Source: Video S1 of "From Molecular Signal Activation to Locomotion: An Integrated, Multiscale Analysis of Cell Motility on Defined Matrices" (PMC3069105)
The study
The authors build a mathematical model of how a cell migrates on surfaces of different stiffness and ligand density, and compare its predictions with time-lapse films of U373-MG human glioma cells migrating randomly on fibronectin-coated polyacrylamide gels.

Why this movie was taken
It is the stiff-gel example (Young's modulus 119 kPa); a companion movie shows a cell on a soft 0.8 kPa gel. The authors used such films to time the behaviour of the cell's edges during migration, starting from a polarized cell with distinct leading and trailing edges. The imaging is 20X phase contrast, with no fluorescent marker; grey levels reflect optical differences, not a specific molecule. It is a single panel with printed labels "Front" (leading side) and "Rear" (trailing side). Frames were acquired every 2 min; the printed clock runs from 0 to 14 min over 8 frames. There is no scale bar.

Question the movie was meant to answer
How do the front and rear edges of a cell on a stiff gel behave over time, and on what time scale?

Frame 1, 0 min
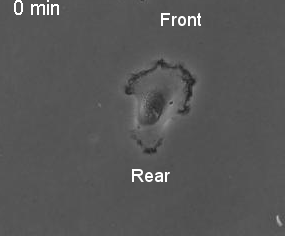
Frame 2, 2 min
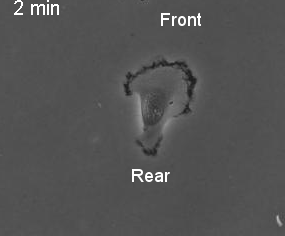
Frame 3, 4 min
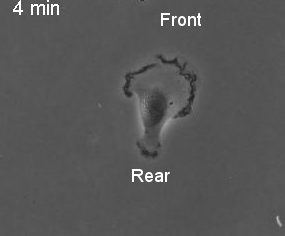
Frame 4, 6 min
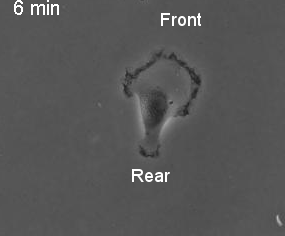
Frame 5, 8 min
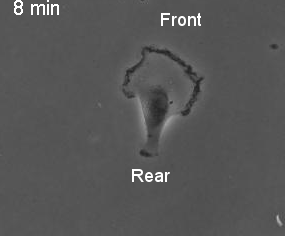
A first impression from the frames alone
Two lateral corners of the lamella hold their positions for all 14 min, even through rear release. Seen: by eye, each corner stays within a few percent of the cell's length of where it began, although the rim there ruffles, thins or fades, the front advances and the tail recoils. After the recoil, the rear margin is drawn up between these two corners, and its retraction is slower from 10 to 14 min. Inference: the cell may have at least three anchored regions (tail tip and two flanks), and only the tail tip let go. The slowdown could then mean the margin became suspended between the lateral anchors. A model with only a front and a rear would miss this, and the flanks may become the next rear. Alternative: the corners are simply stalled edges with balanced protrusion and retraction.

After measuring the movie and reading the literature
Cell's side corners stay put as tail snaps
When a crawling glioma cell's tail let go and sprang forward, the two rear side corners of its fan-shaped front hardly moved on the gel (one held for all 14 minutes, the other until about 12), but no adhesion or force was imaged, so whether they are anchors is untested.

What is untested comes first: no adhesion marker, force map or longer film exists for this cell, so whether its side corners are anchors cannot be decided here.

The cell crawls on a stiff gel with a broad fan-shaped lamella and a narrow tail. Between 8 and 10 min the tail lets go. Both rear corners of the fan hold through that event, with steps of 0.7-2.7 px, while the rear margin moves about 36 px. The right corner stays within 4.3 px of its start, under 5% of cell length, for all 14 min. The left stays within 4.4 px until 12 min, then fades and its detected tip jumps 7-8 px. So the claim 'two corners for all 14 min' holds cleanly for one of two. Stage drift does not explain it.

In the companion soft-gel movie both corners also hold through the recoil (0.8-2.7 px, like their ordinary steps), but over 28 min they drift 7-14 px, though drift of that field could not be verified. In total, 4 of 4 corners in 2 of 2 cells survive release; 1 of 4 stays fixed throughout.

Several measurements go against special anchors. At release, other parts of the rim are as still as the corners. The left corner was weakening. And the rear margin, which slows from 10 to 5 px per 2 min, did not stop at the line between the corners: it was 13.0, 2.5, then -2.2 px behind it. Plain relaxation explains the slowing at least as well as suspension. For anchoring, the margin is concave beside the right corner, which is left behind as a horn, and that corner is fixed in both directions while much of the front advances 15-27 px.

The safest reading is that the lamella stays adhered and only the tail tip lets go. Whether the corners bear load themselves is about even. A stalled edge is the main rival, because an advancing front and a retracting rear must have a still point on each side.

The source paper shows the corners in Fig. 3C and ends its leading-edge line at about them in Fig. 3F, but I found no plot or discussion of their movement. Its other viewed figures are schematics and model curves. The nearest known result is that contractile fibres crossing a migrating cell end in strongly pulling adhesions on both sides (PMC4714978). What is left is a measured example in two cells: real, modest and close to expectation.

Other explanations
1. Stalled edge or kinematic node (about 45%): an advancing front and retracting rear require a zero-velocity point on each flank, and ordinary lamella adhesion keeps it there. For: displacement falls smoothly from front to flank and the whole rim is still at release. Against: one distinct corner stays fixed in x and y for 14 min instead of moving with the cell. Not separable without traction data.
2. Slowing is viscoelastic relaxation, not suspension: favoured over suspension (about 65 to 35). Three points only, and the margin passed the corner line without stopping.
3. Artefact for this movie's corners (under 5%): drift excluded, four thresholds agree through 10 min. The left corner after 10 min is threshold-limited.
4. Flanks become the next rear: untestable, the movie ends.

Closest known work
Nearest opened: PMC4714978 (passages). Ventral stress fibres perpendicular to migration, focal adhesions at both ends, strong traction there, compromised on soft matrix. Same: two lateral anchors joined by a contractile element. Differs: labelled U2OS cells, no tail release. Its soft-matrix prediction is not seen here, since S2 corners also survive release.
PMC4894969 (opened, passages): lateral non-protrusive cortex confines protrusion. Differs: signalling pathway, not fixed corners.
PMC3086868 (opened, passages): keratocytes, friction sets edge protrusion or retraction; cites oscillatory trailing-edge retraction.
PMC7283468 (opened, passages): polarized cell model; no flank anchoring in the passages.
PMC6635457 (opened, no relevant passage). PMC10881163 (listing only): abrupt retraction of a narrow fibroblast tail.
Left as new: corner positions measured through tail release in two glioma cells.

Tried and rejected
Stage drift (rejected for this movie; not settled for S2). First left-corner tracker failed after fading, replaced. Top-of-rim values in a check clipped at y=55, replaced by a check. My earlier statement that the margin came to rest near the corner line is withdrawn: the chord test shows it crossed. My earlier 'about 1 px' for S2 is widened to 0.8-2.7 px. Stiffness specificity: not supported, one cell per gel.

